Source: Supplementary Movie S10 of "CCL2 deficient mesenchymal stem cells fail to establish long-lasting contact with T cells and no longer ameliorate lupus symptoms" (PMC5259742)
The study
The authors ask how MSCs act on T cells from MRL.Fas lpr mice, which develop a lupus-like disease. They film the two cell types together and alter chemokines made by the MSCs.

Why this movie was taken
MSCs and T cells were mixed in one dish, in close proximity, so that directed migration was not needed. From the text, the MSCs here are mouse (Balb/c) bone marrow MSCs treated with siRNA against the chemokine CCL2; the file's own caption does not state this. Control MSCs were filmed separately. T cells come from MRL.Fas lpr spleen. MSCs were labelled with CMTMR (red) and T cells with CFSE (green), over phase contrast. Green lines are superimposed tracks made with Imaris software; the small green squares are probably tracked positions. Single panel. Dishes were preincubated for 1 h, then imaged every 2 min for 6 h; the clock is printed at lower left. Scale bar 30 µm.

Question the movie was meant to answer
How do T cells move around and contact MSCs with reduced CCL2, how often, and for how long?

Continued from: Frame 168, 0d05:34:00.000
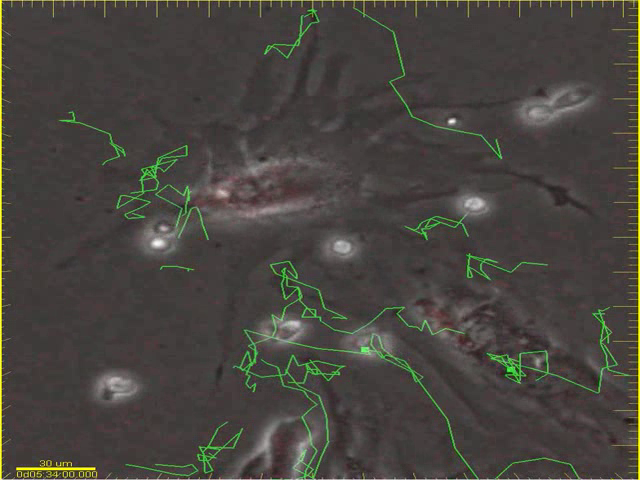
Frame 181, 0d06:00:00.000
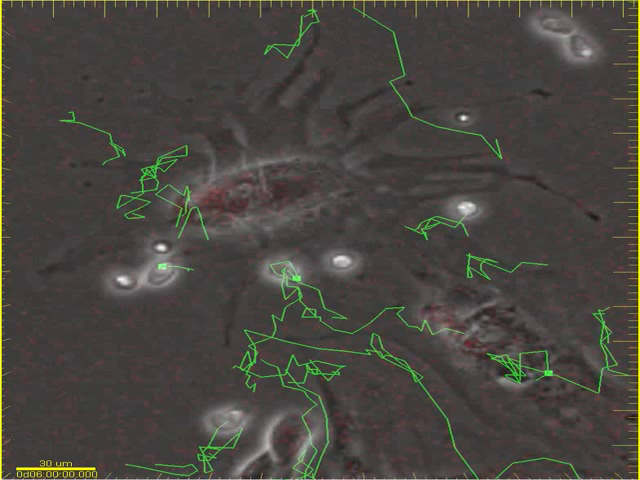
The recording ends with contacts still turning over: CCL2-reduced MSCs keep meeting T cells without arresting them all. The shuttling T cell finally leaves the lower MSC's margin. It meets another cell at about 5:38, and they seem to pass each other, though identities could swap. One then crawls about 50 µm down to touch another MSC's edge at the bottom of the field by 5:54; the other hovers roughly 25 µm below the central MSC's body from about 5:52. A rounded, phase-dark body appears over the lower MSC at about 5:50, near the marker of the cell that crossed onto it, which probably means that T cell is still there.

A cell from open substrate, probably one that left the central process's tip near 3:00, covers roughly 68 µm by 5:48 (nearly 5 µm/min), then stops against the compact visitor. That visitor shifts some 20 µm outward, pushed or crawling, leaving the small body behind at the MSC's margin; the two are separate, but an MSC bleb or remnant is not excluded. The newcomer's marker appears only after arrival, so its approach goes untracked.

The central MSC's body remains compact while its fanned processes lengthen. Search and contact therefore persist despite CCL2 reduction, if effective; whether retention is weaker needs the control.

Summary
MSCs in close proximity to T cells offer an adhesive surface that lymphocytes crawl along, leave and revisit. One T cell stayed with the lower MSC and then the central MSC for about 94 min, alternately flattening and rounding, and probably remained on one or the other until about 2:24. This fits cycles of adhesion and release better than a stable synapse. Another probed the central MSC's flank from about 0:48 to 1:48, then left the field by 2:12. Later visitors behaved similarly: one contact lasted about 10 min (2:30–2:40), one cell lingered beside the central MSC from 4:16 for over an hour, one shuttled along the lower MSC from about 5:06 to 5:36, and one crossed onto the lower MSC's body at about 5:14. Crawling was typically 1–5 µm/min, with bursts near 10. A CFSE-labelled T cell divided at 0:48–0:52, and a cell without visible CFSE divided at 1:44–1:48. The central MSC's CMTMR-labelled body compacted by over a third between about 4:10 and 4:50 and stayed compact, while new processes fanned out from about 5:00. CFSE faded from dim cells within about 20 min and from bright ones by about 2:50, probably through bleaching, so most later cells are identified by shape and tracks.

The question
Partly. T cells still find and touch these MSCs, so CCL2, if well depleted, is not essential for contact. Movement is mostly searching with local reversals. I noted roughly ten close encounters, counting returns. They lasted from minutes to over an hour and usually ended in departure. The 0:00–1:34 frames show long association, 2:30–2:42 a brief contact, 3:28–3:40 returns, and 4:16–5:34 a long stay. Exact frequency and duration remain uncertain because cell identities can swap, membrane contact is unresolved, and tracks start late or stop early. A sister recording at the same scale and duration (Movie S7, probably the control) carries about 2.7 times as much drawn track, in dense tangles around its MSCs, with about 1.3 times as many cells. That agrees with weaker holding here, and with the same group's later statement that human MSCs use CCL2 to attract mouse T cells (PMC7077055). However, that movie's treatment is not confirmed and its tracks were selected, so replicates and confirmed knockdown are still needed.

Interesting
1. Two lymphoid cells divided near the MSCs (0:48–0:52; 1:44–1:48). Suppression may be incomplete, or may act before cells commit to division. I am confident of the divisions, but not of the second cell's type or of any link to CCL2. A cell-cycle reporter and a CD3 label, compared across distances from control and knockdown MSCs, would test this.

2. The central MSC's body compacted and did not re-spread, yet its upper margin put out lengthening processes (about 4:10–6:00), which changes the surface available for contact. Actomyosin contraction with protrusion is probable; siRNA or light stress is possible. Two overlapping MSCs probably made up this body, so contact counts per MSC are uncertain. An F-actin or myosin reporter, MSC-only and low-light controls, and mild ROCK inhibition would separate these.

3. Lymphoid cells formed transient pairs and clusters: daughters stayed paired long after cleavage, a passing cell joined a trio to make a quartet, and a chain came and went (about 3:26–5:12). Cell–cell adhesion may compete with MSC contact. I am fairly sure of the clustering, unsure of the cause. Blocking LFA-1 or ICAM-1 and measuring both contact types would test it.

